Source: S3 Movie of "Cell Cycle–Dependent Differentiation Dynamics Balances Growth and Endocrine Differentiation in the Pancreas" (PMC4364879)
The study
The authors film explants of embryonic mouse dorsal pancreas in 3-D, follow single cells over time, and match the last frame to immunostaining for SOX9 (pancreatic progenitors) and NEUROG3 (endocrine progenitors), to ask how individual progenitors contribute to organ growth and endocrine differentiation.

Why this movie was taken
It is an example of single-cell tracking. The bud came from an E12.5 Pdx1tTA/+; tetO-H2B-GFP embryo and was cultured on a fibronectin-coated coverslip for about 24 h before imaging. H2B-GFP, shown in white, labels nuclei of cells originating from the pancreatic epithelium. Blue and red spots were added by the authors to mark two tracked cells and any descendants; the colours are not fluorescent markers. Fate markers are not visible in the movie. Single panel, confocal 3-D maximum intensity projection, one frame every 6 min; the printed clock (h:min:s) runs from 5:00 to 13:54. Scale bar 20 µm.

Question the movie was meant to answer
What does each marked cell do during the recording, when, and where do it and any descendants end up relative to each other and their neighbours?

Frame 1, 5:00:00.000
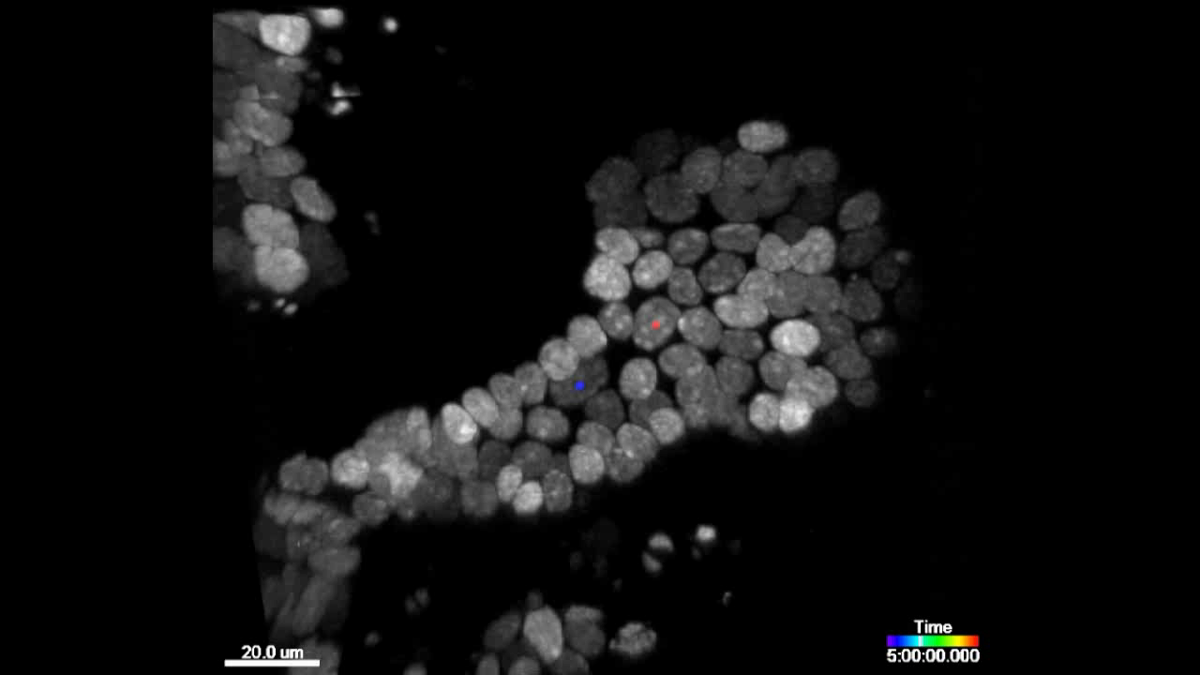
The pancreatic bud's epithelium is growing as a branched sheet of cells, here a narrow stalk widening into a rounded lobe. Pdx1-driven tTA loads histone H2B-GFP into its chromatin, so each epithelial nucleus can be followed through interphase and mitosis, while the surrounding mesenchyme stays unlabelled. Uneven brightness probably reflects differing reporter expression, dilution by division and depth, so it cannot be read as fate.

At about this stage, SOX9-positive progenitors are known to divide to enlarge the epithelium, while some switch on NEUROG3, largely leave the cell cycle and become endocrine. A progenitor can therefore yield two progenitors, two endocrine-committed cells or one of each. Tracking asks when each marked cell divides, if it does, and whether its daughters stay together; fate has to come from staining afterwards.

Now the nuclei are closely packed and mostly oval and smooth-edged, with speckles that are probably chromocentres, so most cells are in interphase. The two marked cells lie inside the epithelium where stalk meets lobe, in the same small region but about 21 µm apart, more than two nuclear diameters. The stalk-side one is dimmer and partly overlapped by neighbours. Both nuclei are intact, uncondensed and larger than many around them, which would fit late S or G2 before division, though size in a projection is weak evidence.

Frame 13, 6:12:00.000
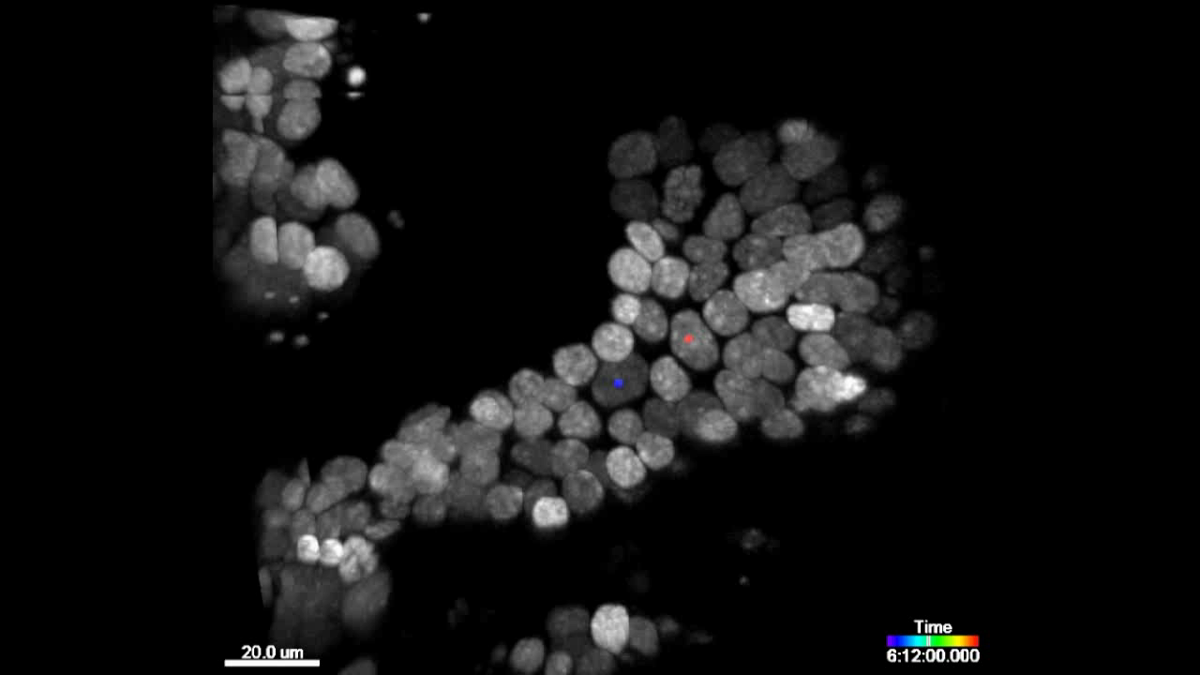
Both marked cells are still in interphase 72 minutes on: neither has condensed its chromatin or divided. The stalk-side nucleus has slipped out from under its edge neighbours and become broad and round, while its lobe-side partner has turned more oval with its speckles intact. Their large size still fits G2, and the rounding could be an early step toward mitosis, but changing tilt or depth would look similar. The pair has travelled several micrometres with the surrounding epithelium and come slightly closer together, so most of this is probably collective tissue movement plus small local rearrangements.

Elsewhere the epithelium is proliferating. A nucleus in the outer lobe condensed into coarse clumps by about 5:36 and is still clumped, with no aligned plate or separated chromosomes, which suggests a long prophase or prometaphase. At the stalk base, two small compact bodies now lie beside a clumped nucleus; they could be newly separated sisters, though dying fragments are not excluded.

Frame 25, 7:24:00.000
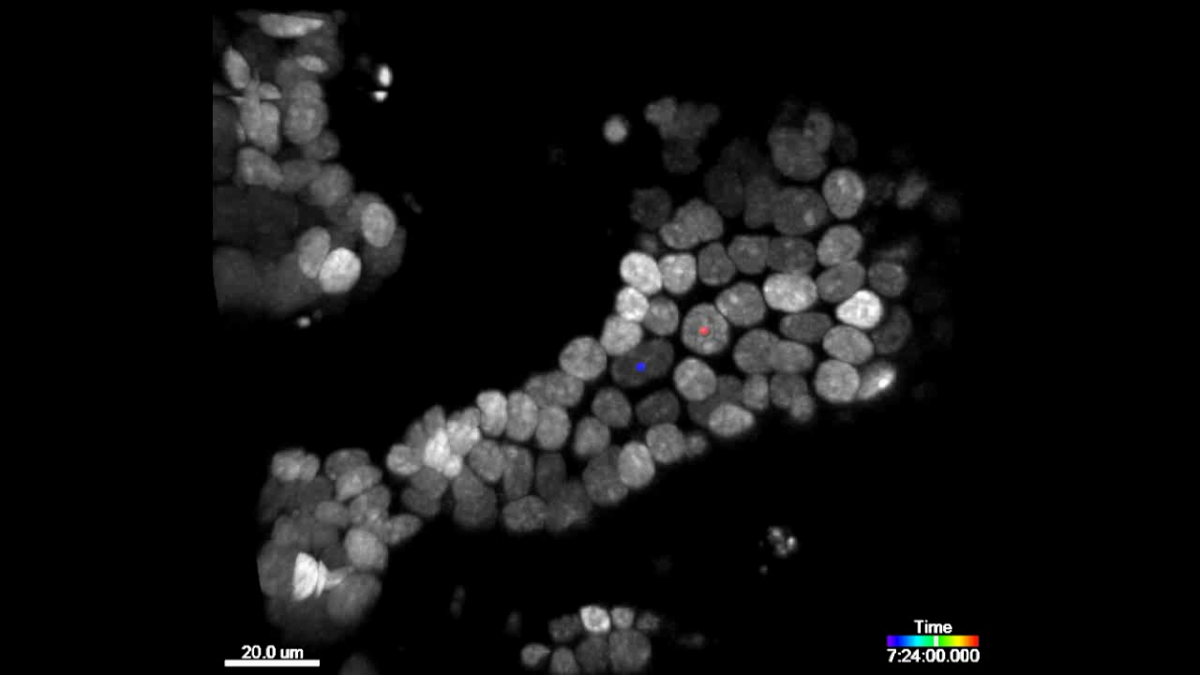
Neither marked cell has divided after nearly two and a half hours, but the lobe-side one may be approaching mitosis. The stalk-side nucleus has lost its roundness and lies elongated against the edge cells, so its earlier rounding was probably tilt or squeezing by neighbours rather than preparation to divide. Its lobe-side partner stayed oval until about 7:12, then became round with coarser, more numerous speckles. That would suit late G2 entering prophase, but without threadlike condensation it could also be a change of tilt. They remain separate but close, about 15 µm apart, drifting together within the epithelium.

Around them, mitosis proceeds asynchronously. The long-condensed outer-lobe nucleus left its place between 6:36 and 6:42, after more than an hour as clumped chromatin, without a separation that can be followed. One near it condensed by 6:54 and at 7:12 had been replaced by two compact bodies, probably separating chromosome sets. Other compact bodies lay beyond the lobe margin from 6:48, and one faded by 7:12; they may be extruded dying fragments. At the stalk base, the supposed sisters became irregular pieces, which weakens the division reading.

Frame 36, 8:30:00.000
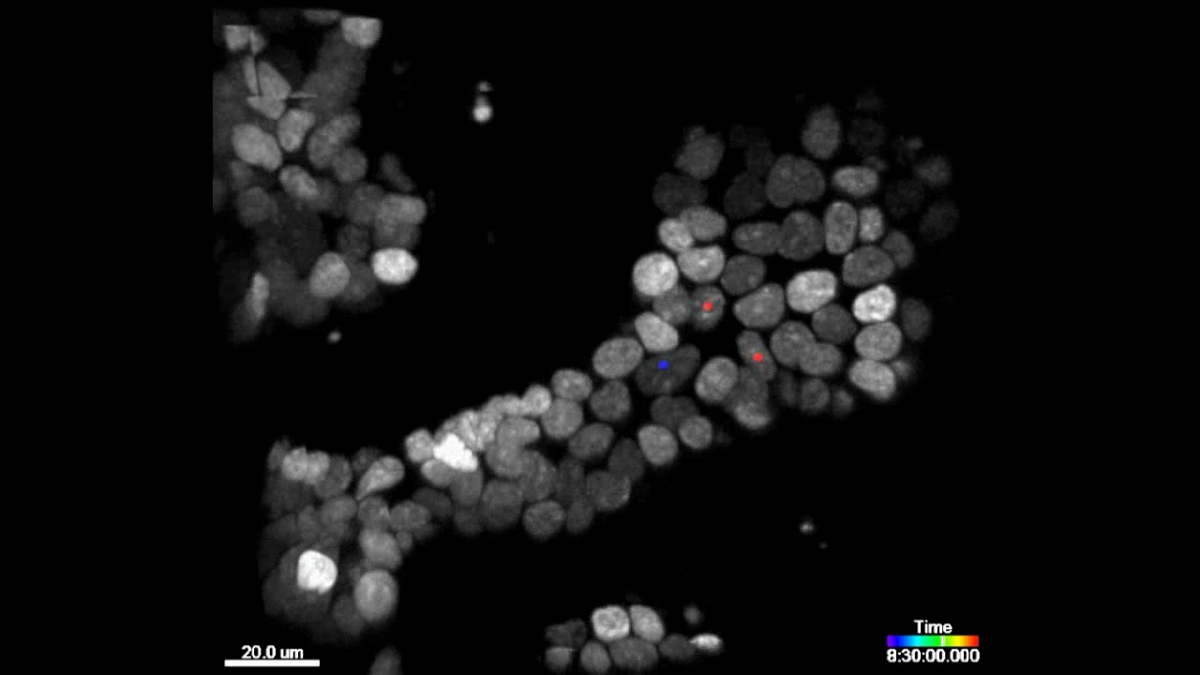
The lobe-side marked cell has divided, while its stalk-side partner remains one undivided interphase nucleus. The lobe-side cell's chromatin was condensed into coarse clumps by 7:36 (prometaphase), aligned as a ragged bar at 7:42, probably a metaphase plate seen edge-on, and had parted across that bar into two compact sets by 7:48. This supports the late G2 reading at 7:24. Clumping to separation took about 12 minutes, so the outer-lobe nucleus that stayed clumped for over an hour earlier looks delayed or arrested. Both daughters were decondensing by 8:00 and are now small, dimmer interphase nuclei, as expected when halved chromatin spreads out again.

The division axis ran roughly across the stalk-to-lobe direction. Most of the separation arose by 7:48, about 13 µm, and has grown only slightly since to about 15 µm, so the spindle and cytokinesis probably set it more than later migration. One daughter sits beside the edge cells; the other is elongated and wedged among neighbours toward the opposite margin. Their nuclei are apart, but the unlabelled cytoplasms could still touch.

The division adds a cell to the epithelium but does not reveal either daughter's fate. The stalk-side cell's persistent large size neither confirms nor excludes a coming mitosis.

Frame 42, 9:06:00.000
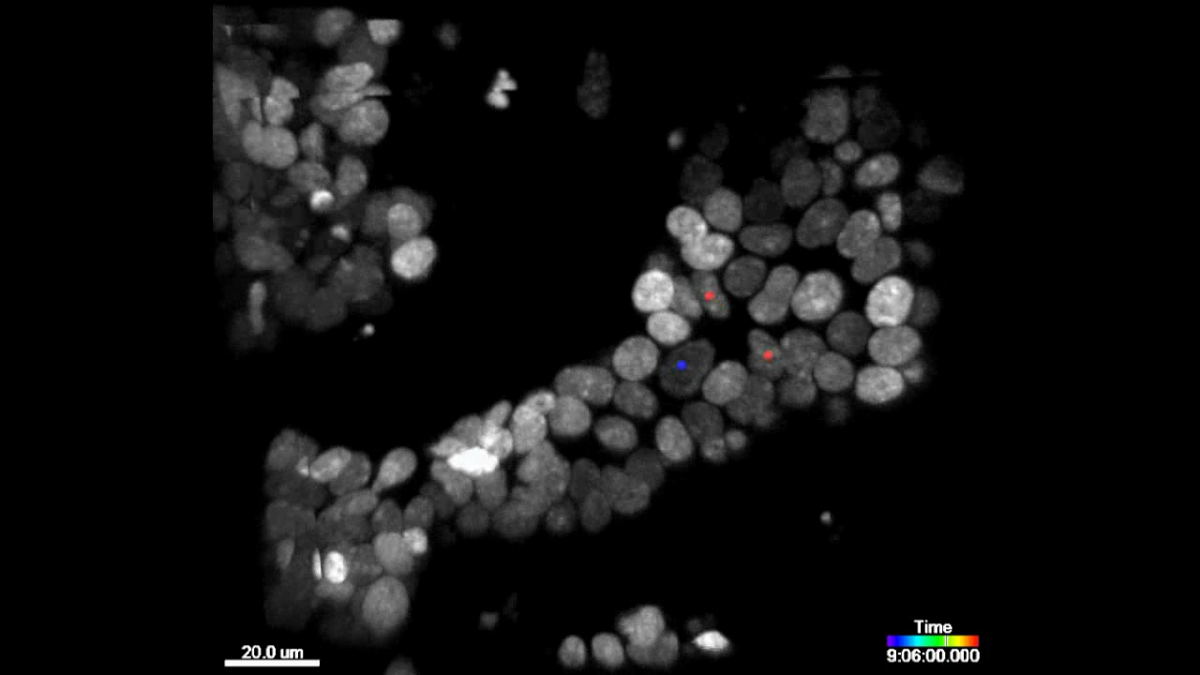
Both daughters of the lobe-side cell stay in interphase, probably early G1, and settle into separate places in the epithelium. The daughter beside the edge cells has become narrow, wedged next to its neighbour, and its sister looks more angular. This reshaping probably reflects crowding, since other nuclei deform too: one in the lobe near them now has a pinched waist but no condensed chromatin. The sisters are now about 17 to 18 µm apart, up from 15, so slow local rearrangement is adding to the separation set by mitosis.

The stalk-side cell still has not divided. Its dim nucleus has broadened again without condensing and has moved toward the lobe, ending about as close to one daughter as the daughters are to each other. Nearness therefore does not identify sisters here; the lineage has to be tracked.

Midway along the stalk, an intensely bright nucleus that was clumped at 8:30 drew into a flat, ragged-edged bar by about 8:48 and has held that shape. At about 11 by 6 µm it matches the plate of the lobe-side cell, so it is probably a metaphase plate, but without chromosome separation, a dying, compacted nucleus remains possible.

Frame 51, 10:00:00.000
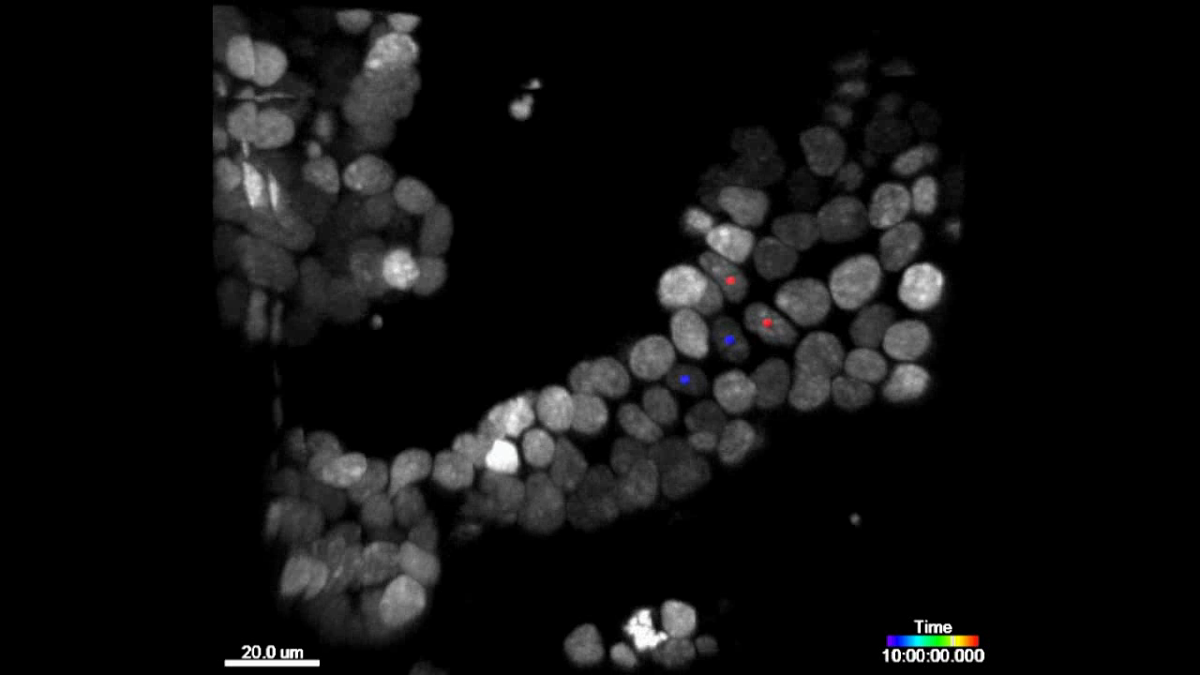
The stalk-side marked cell has now divided. Its chromatin looked coarser at 9:12, was clumped by 9:18 (prometaphase), bristled with chromosome arms along a broad bar at 9:24 (probably metaphase), and had split into two compact sets by 9:36. Both daughters are now small, dim, decondensed interphase nuclei. Its long-lasting large size fits a long S/G2. It divided about 1 h 50 min after its partner, so close neighbours are not synchronised.

This division ran roughly along the stalk-to-lobe axis, about perpendicular to the first. Its daughters drew back from 15–16 to about 13 µm. The earlier pair, which stayed 17–19 µm apart until 9:36, closed to about 14 µm by 9:42, just as the neighbour's chromosome sets parted beside them, and reached about 12 µm by 10:00. The inner sister shifted toward the space beside the new daughter, so the division may have let neighbours repack, though one coincidence cannot show cause and tilt in projection may contribute. One new daughter lies about 9 µm from an unrelated marked cell, nearer than its own sister.

In mid-stalk, the bright plate-like mass rounded into a compact body by about 9:36–9:42 without a visible split. The timing would suit exit from metaphase with the second set hidden in depth, but no sister can be identified.

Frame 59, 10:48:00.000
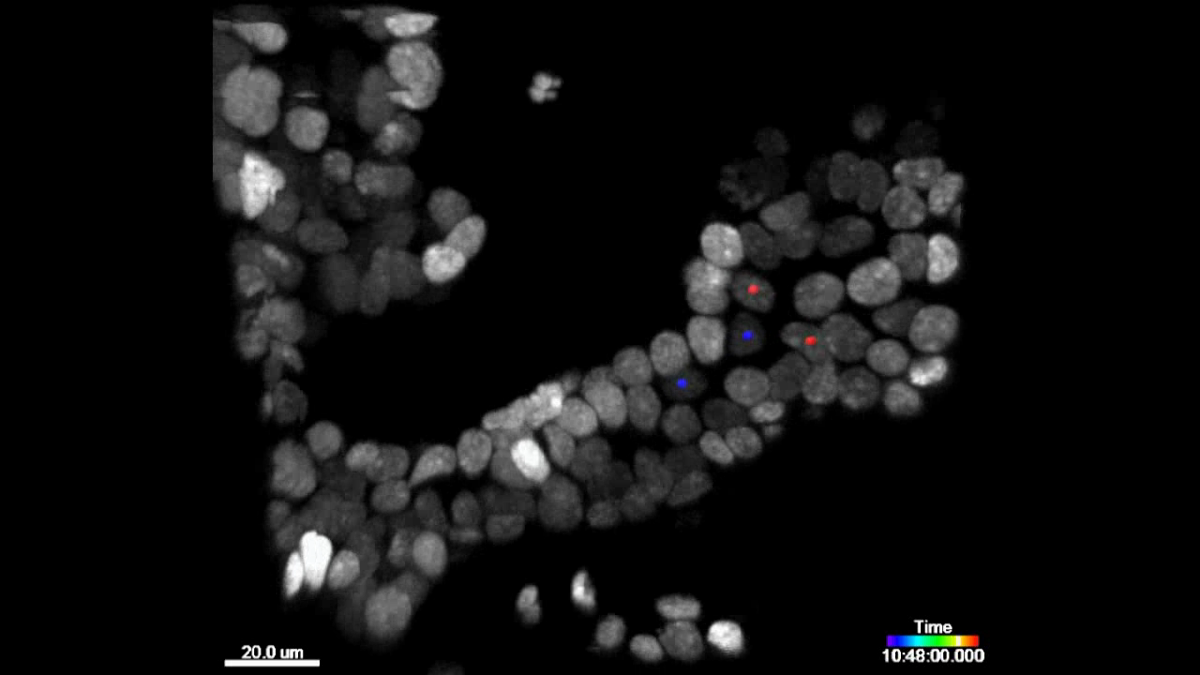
Neither marked lineage divides again. All four daughters are dim interphase nuclei, probably in G1, and the change is in their positions. The lobe around them drifts about 3–4 µm away from the stalk, but one stalk-side daughter stays behind, widening its sister pair from about 13 to 16–17 µm, mostly by 10:24. In the other pair, the inner daughter advances nearly 10 µm and narrows against a larger nucleus; its gap goes from about 12 to 16 µm, mainly between 10:30 and 10:42. The earlier closing was therefore temporary. Unequal movement within a shared drift suggests local neighbour exchange, though nuclei may also shift inside their cells.

The lineages are now interleaved: the lobe-side daughter of the later division sits about 10 and 13 µm from the two unrelated daughters, nearer than its own sister.

The mid-stalk mass has become a smoother oval, favouring decondensation over death, but I cannot identify a sister. At the stalk's far end, intensely labelled, smooth-edged nuclei are coming into view at the edge of the imaged region, first as a sliver at 10:06. They probably arrive with the explant's drift, and no mitosis is visible there.

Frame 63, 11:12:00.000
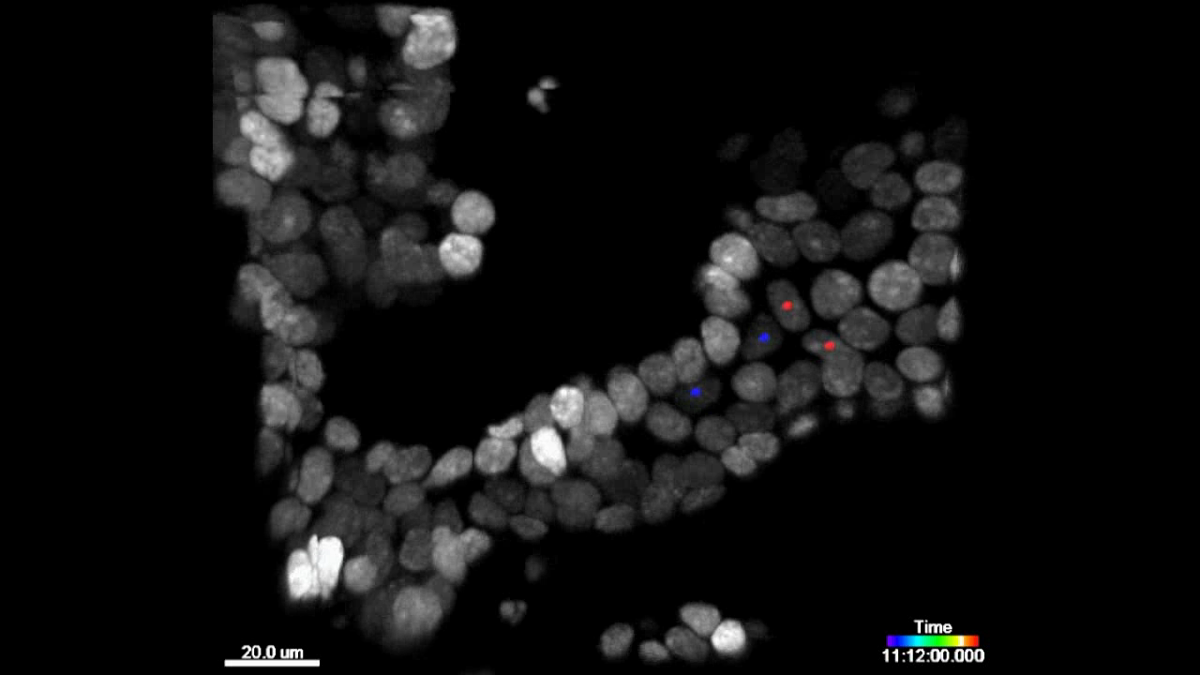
Neither lineage divides again, but the first pair of sisters is drawn back together. The daughter that had sat beside the edge cells moves about 8 µm into the epithelium, roughly twice the 3–4 µm outward drift of the other tracked cells and nearby nuclei, and lengthens as it enters the space beside a large nucleus. It closes on its sister steadily from about 16 to 12 µm, mostly by 11:06, reversing the widening seen before 10:48. Sister distance in this packed tissue therefore fluctuates, probably as nuclei squeeze through changing gaps.

The later pair stays apart, at about 17–19 µm. Its lobe-side daughter still lies only 8 µm from an unrelated marked cell, so the lineages remain interleaved.

Elsewhere, a bright nucleus in the neighbouring branch is coarsely clumped from about 10:54 to 11:06 and gives way to two rounded bodies at 11:12, probably a division. The bright nuclei at the stalk's far end have come further into view and look smooth-edged, like interphase nuclei.

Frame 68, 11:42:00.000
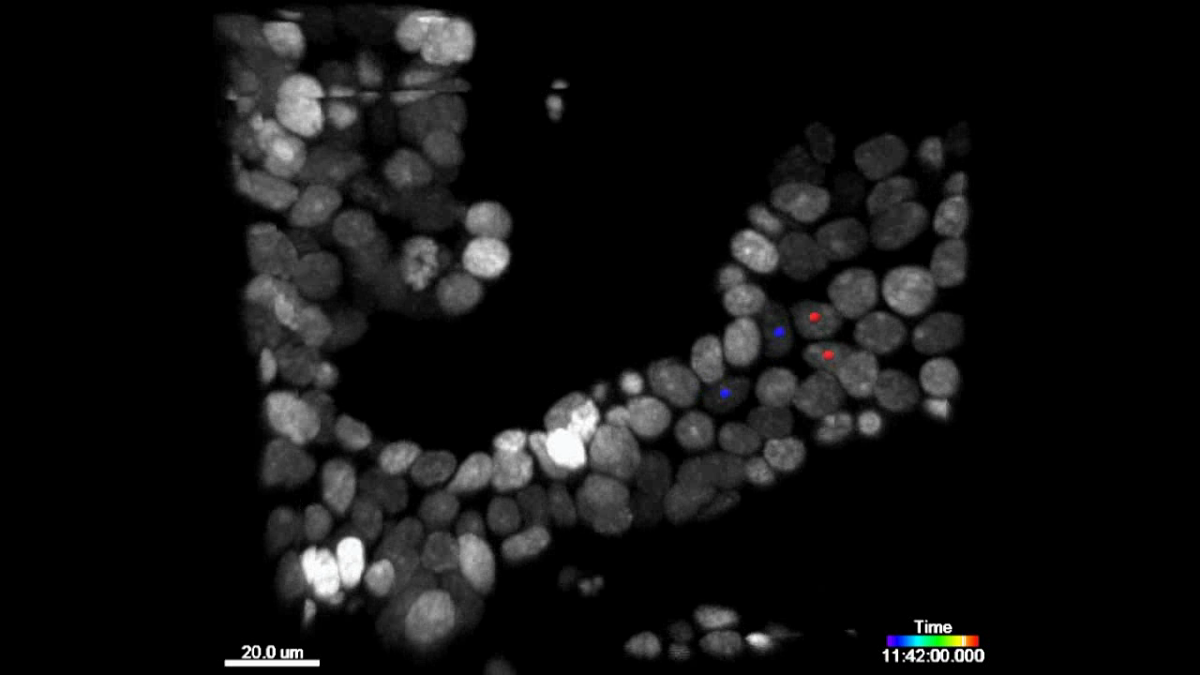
Neither marked lineage divides again. The first pair of sisters keeps closing, from about 12 to 8–9 µm, mostly by 11:24, and now lies almost side by side. One sister advances about 6 µm and the other only about 2, while nearby nuclei shift about 4 µm. Both therefore move relative to their neighbours, probably by local repacking. The later pair remains about 17 µm apart, and its lobe-side daughter still sits about 8 µm from a cell of the other lineage. Proximity again fails to reveal kinship.

The other branch and detached nuclei drift the same way, so the "outward" component is probably whole-explant or stage movement, not lobe growth.

In that branch, a nucleus condenses into coarse clumps at 11:36–11:42, probably prophase or prometaphase. The bright mass in mid-stalk has broadened and brightened, staying smooth-edged; this looks more like a swelling or overlapping, strongly labelled nucleus than renewed condensation, although its signal is saturated. Tiny round bodies appear beside the stalk's edge cells, possibly fragments of a dying cell.

